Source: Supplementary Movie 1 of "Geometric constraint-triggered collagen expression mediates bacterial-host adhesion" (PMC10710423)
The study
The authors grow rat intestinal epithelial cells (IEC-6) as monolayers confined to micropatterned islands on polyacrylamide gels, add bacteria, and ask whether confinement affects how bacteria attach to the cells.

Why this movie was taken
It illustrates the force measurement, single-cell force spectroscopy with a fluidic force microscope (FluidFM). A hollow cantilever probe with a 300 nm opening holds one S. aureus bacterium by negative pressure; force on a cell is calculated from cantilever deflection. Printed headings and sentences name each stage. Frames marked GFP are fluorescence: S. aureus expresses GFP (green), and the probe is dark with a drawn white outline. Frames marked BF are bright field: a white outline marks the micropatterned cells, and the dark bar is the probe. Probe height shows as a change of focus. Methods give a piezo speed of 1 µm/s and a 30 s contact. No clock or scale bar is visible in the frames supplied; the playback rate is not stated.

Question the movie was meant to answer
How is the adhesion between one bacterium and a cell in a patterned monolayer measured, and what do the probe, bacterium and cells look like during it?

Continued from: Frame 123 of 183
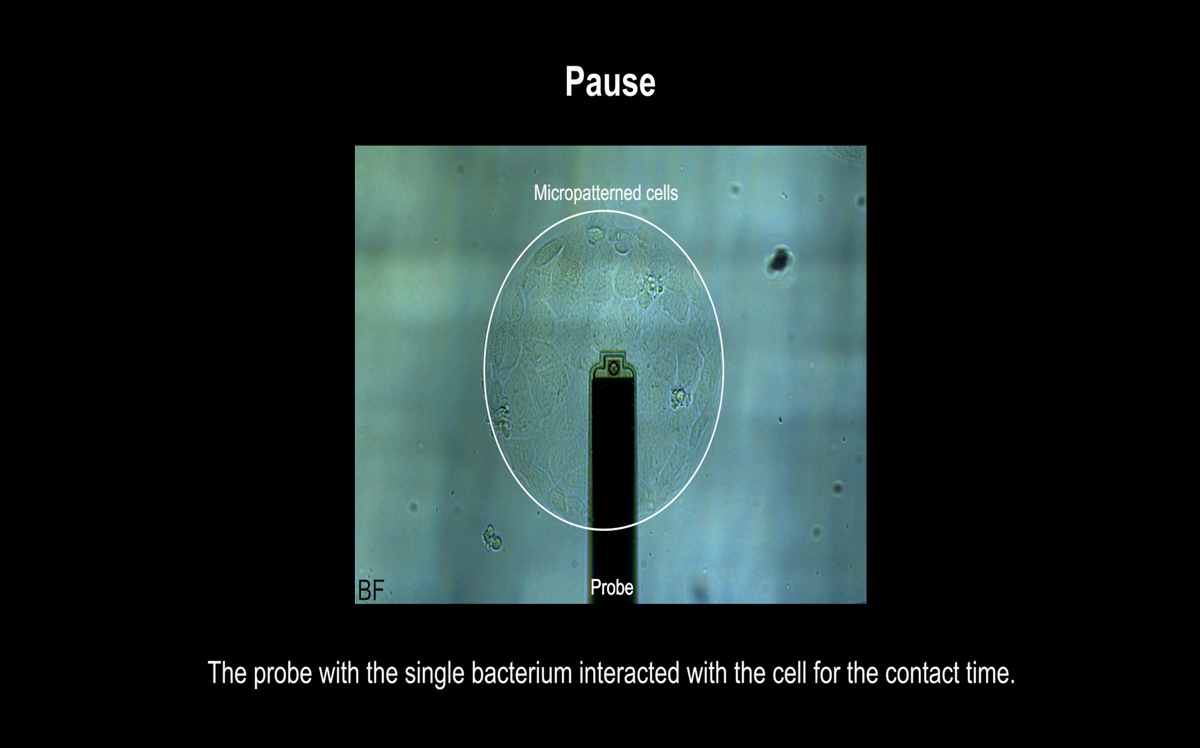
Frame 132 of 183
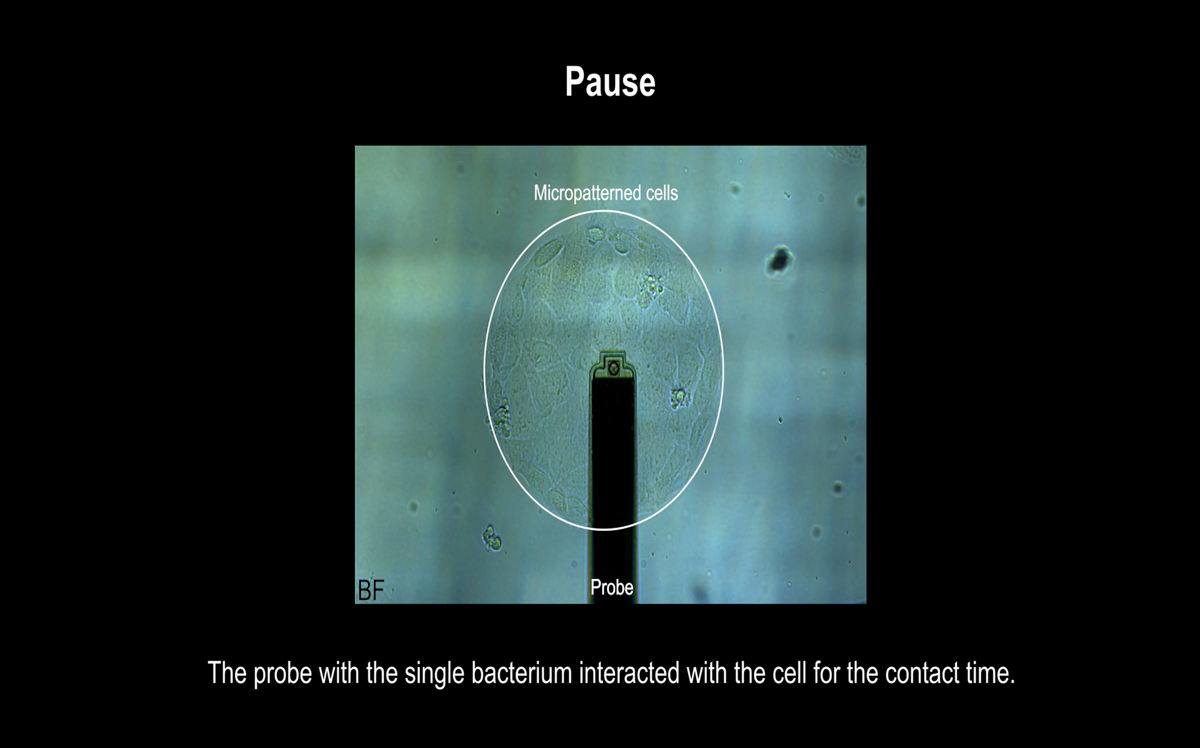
The coccus and the interior IEC-6 cell probably remain in their hold, and neither the probe nor the epithelial sheet visibly changes. The tip keeps its focus over the same cell, so retraction has not begun, and the neighbouring borders show no delayed contraction or retreat from the contact.

Bond number probably depends on how long the surfaces touch as well as on which receptors the cell displays. Giving every bacterium the same contact time therefore lets differences in detachment force between confined monolayers be read as differences in the host surface or cortex, provided the pressing force is also matched. Whether bonds are still accumulating here or have levelled off cannot be seen; that would need pulls after different hold times.

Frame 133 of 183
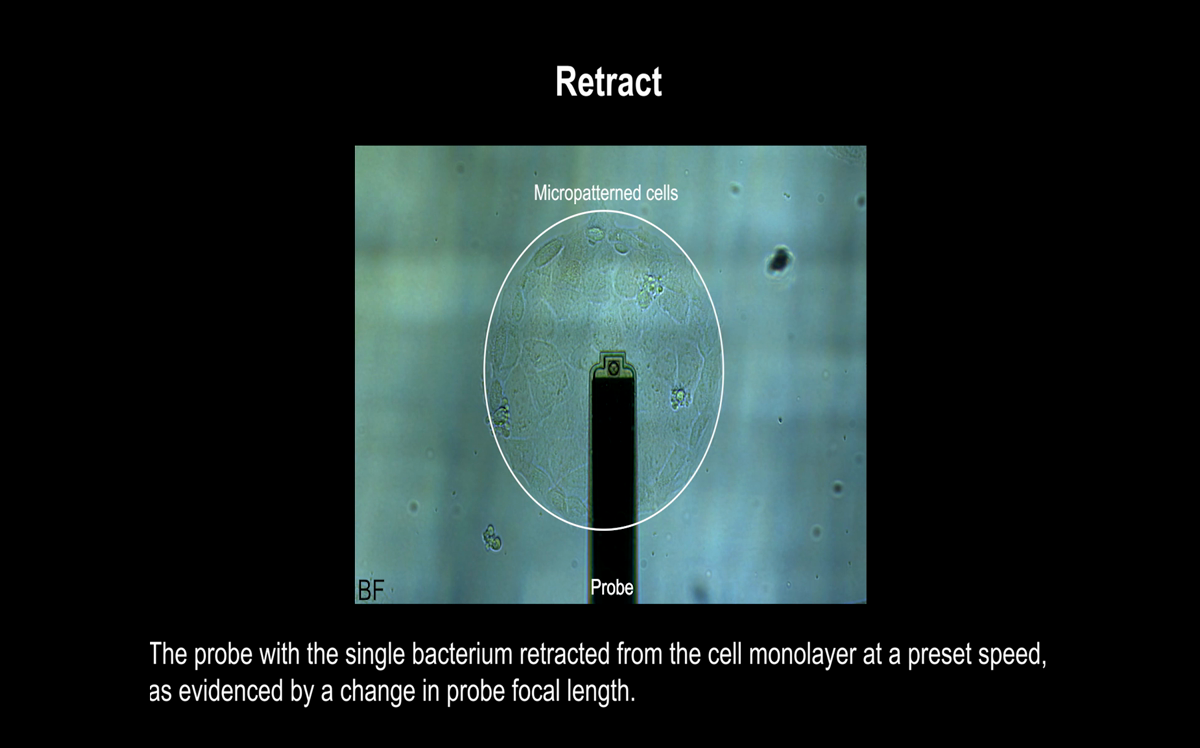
The bond between the coccus and the interior IEC-6 cell is about to be tested by pulling, but separation is known so far only from the caption. The probe's opening is as sharp as during the hold, and the neighbouring cell borders and blebbed clusters are unchanged, so any upward travel is still too small to see.

As the probe rises, the pressing load should first be relieved, and then the adhesin–receptor bonds will come under tension. Where receptors are anchored to cortical actin, force should build steeply; where they are not, the membrane may be drawn out into a thin tether that holds the bacterium over several micrometres before letting go. The preset speed matters because bond strength usually depends on how fast force is applied. The reading reflects host adhesion only if the coccus leaves the cell while still on the probe, which bright field cannot show.

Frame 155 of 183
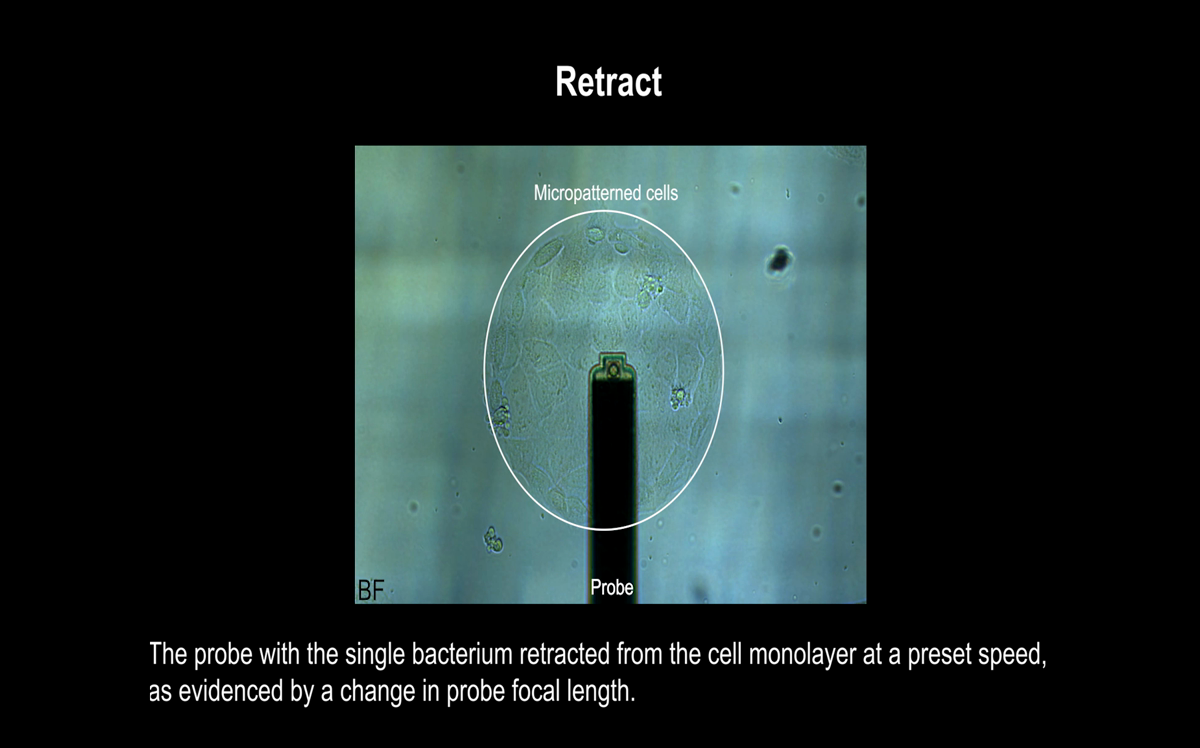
The probe is now rising from the interior IEC-6 cell, so any adhesin–receptor bonds are probably being stretched or have already broken. The tip's edges and opening gradually thicken and blur while the epithelial borders stay in focus, retracing the descent in reverse at the same pace. If the hold, from the probe's halt to the start of this rise, was the stated 30 s, each frame is about half a second, and at 1 µm/s the rise so far is roughly 11 µm. That is far beyond the reach of a single adhesin–receptor pair; if the coccus is still attached to both cell and probe, stretched cortex or membrane tethers would have to span the gap.

The host cell is not visibly pulled out of the sheet: nearby borders neither pucker nor shift, and the blebbed clusters stay attached. This fits a load that is small compared with the cell's hold on its neighbours and matrix, so what gives way is probably either the bacterial contact or the suction grip. Release itself cannot be seen; it would appear as force steps in cantilever deflection, and bright field cannot show whether the coccus left with the probe.

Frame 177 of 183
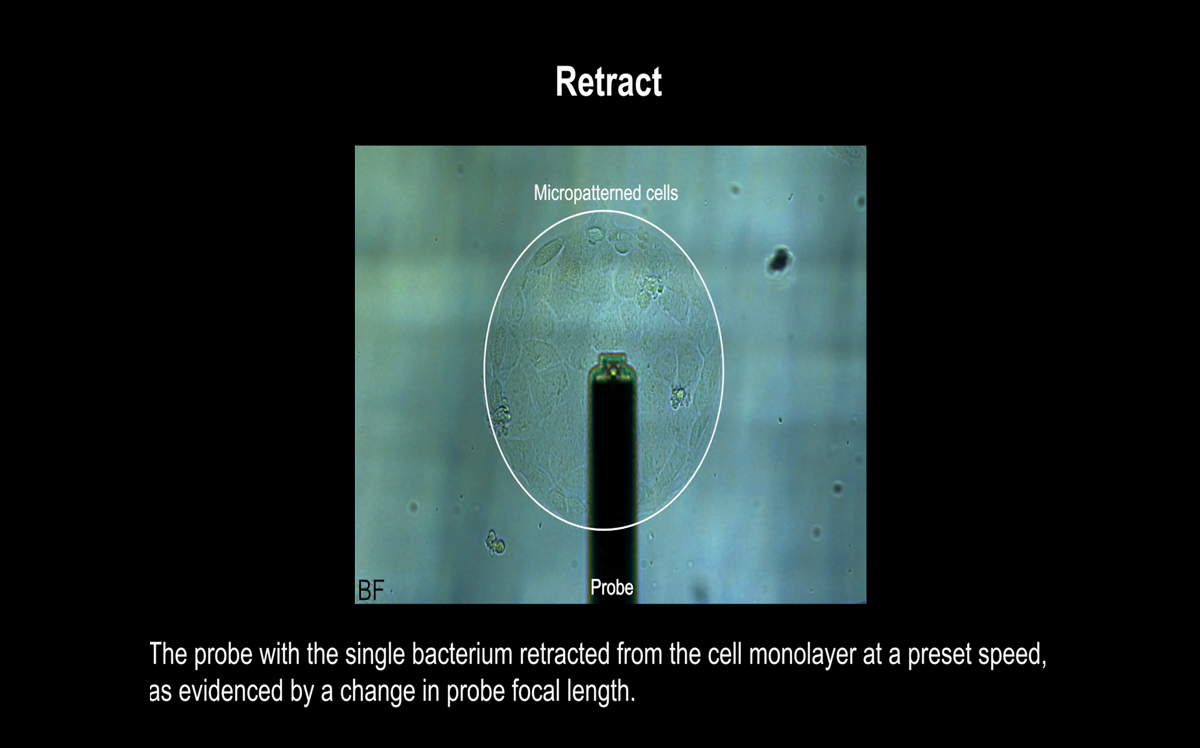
The coccus and the interior IEC-6 cell have probably separated by now, because the probe has risen far and then stopped, with no sign of the sheet following. The opening loses its crisp ring and the tip's edges thicken further until about five frames before this one, then hold steady, while the epithelial borders keep their focus. The tip is now more blurred than when the approach first came into view, so it stands higher than it did then; by the same estimate of frame rate and speed, the whole rise is close to 20 µm. Tethers pulled from neutrophils can reach about 20 µm [PMC8230032], so a last thin connection cannot be excluded.

The sheet shows no late recoil, puckering or gap near the tip. A cluster at the island's rim, away from the probe, slowly bulges a bleb, which is probably its own activity. Any damage or deformation from the pull was therefore too small or local to see, as expected if individual bonds, a tether or the suction grip gave way rather than cell–cell junctions. If suction failed, the coccus would remain on the cell. Seeing its GFP still at the opening after the pull would settle this; the force curve would give the detachment strength.

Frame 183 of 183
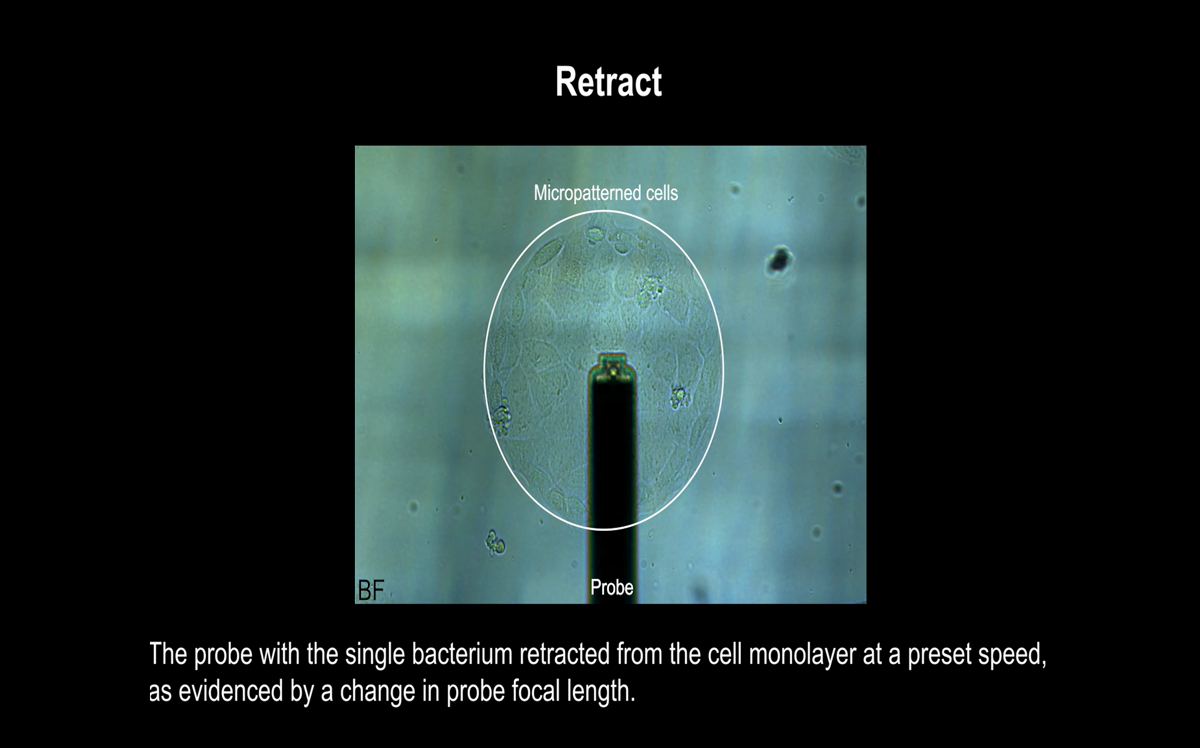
The coccus and the interior IEC-6 cell probably remain apart as the movie ends, with no visible change in this last interval. The probe stays above the sheet with its opening equally blurred, so any further rise is too small to see. The neighbouring epithelial borders and blebbed clusters keep their places, so the whole cycle of touch, hold and pull has left the surrounding monolayer visibly intact.

An intact sheet matters because the recorded force should then reflect the bacterial contact, including any stretching of membrane and cortex beneath it, and not the tearing of cell–cell junctions or detachment from the gel. The movie does not show how strongly the pair adhered, whether the coccus left with the probe, or whether confinement changed the bond. Those answers need force curves from many bacterium–cell pairs, compared between differently confined monolayers.

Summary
*S. aureus* is non-motile, so lasting attachment depends on surface adhesins engaging a host cell. Here a suction probe presses one coccus onto an IEC-6 cell and then pulls it away, and cantilever deflection reports how firmly the pair holds. There is no clock, so times are frame numbers. Stage movement brings a GFP-expressing coccus to the opening by frame 20, above a faintly visible epithelial island; it wanders there until about frame 37, when it locks in place and its spot blurs while its neighbours move together and stay sharp, so it is held. From frame 44 the view is bright field: the probe descends toward an interior cell of a confluent, circular island and halts abruptly at about frame 72, probably on contact. Adhesin–receptor bonds probably form and the cortex relaxes during the hold (captioned frames 79–132); neither is visible. Rising begins at about frame 133, at the descent's pace, and stops at about frame 172, so any bonds were probably stretched and broken. The sheet shows no visible retraction, puckering or tearing through frame 183.

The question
The movie answers this partly. Capture is clear: the coccus stays with the probe while free bacteria do not (frames 37–43). Vertical travel is also clear: the probe's opening is blurred at frame 44, crisp at 101 and 133, and more blurred by 183 than at the start, over a monolayer in constant focus. Contact is not seen directly, but the sharp halt near frame 72 supports the caption. If halt to rise, about 60 frames, is the stated 30 s, each frame is about half a second, and at 1 µm/s the final rise is roughly 20 µm. The bacterium cannot be seen in bright field, so its release, and whether it left with the probe, are not shown. Adhesion strength is not shown either; it would come from cantilever deflection. With one island and one cycle, the movie cannot test confinement.

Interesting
First, several rim cells are narrow and lie along the island boundary, while interior cells are broad and polygonal (frame 44 onward). Rim cells may differ in tension, cortex or receptor display, so adhesion could depend on position. The study's own simulation of a circular monolayer (Supplementary Movie 2) places nearly all adherent bacteria in a band at the edge, but that is a model, and this movie probes only an interior cell. Force curves from rim and centre, with traction and integrin, syndecan or fibronectin staining, would test it.

Second, the blebbed clusters on the sheet stay active while the intact cells are still: one bleb shrinks as another swells (about frames 56–100), and a rim cluster slowly bulges a new one (about frames 123–183). A similar cluster outside the island shifts and turns. They are probably dying or extruded cells, with the outer one loosely held; passive wobble of loose vesicles is possible. Confinement may promote extrusion. Caspase and membrane-integrity dyes with longer imaging would distinguish these.

Third, free bacteria appear as separate GFP points and wander relative to one another (frames 11–43), probably by Brownian motion or weak flow. Some points could be dividing pairs, which would change contact area; this is uncertain at this resolution. High-magnification imaging with a wall or septum dye before each pull would tell.

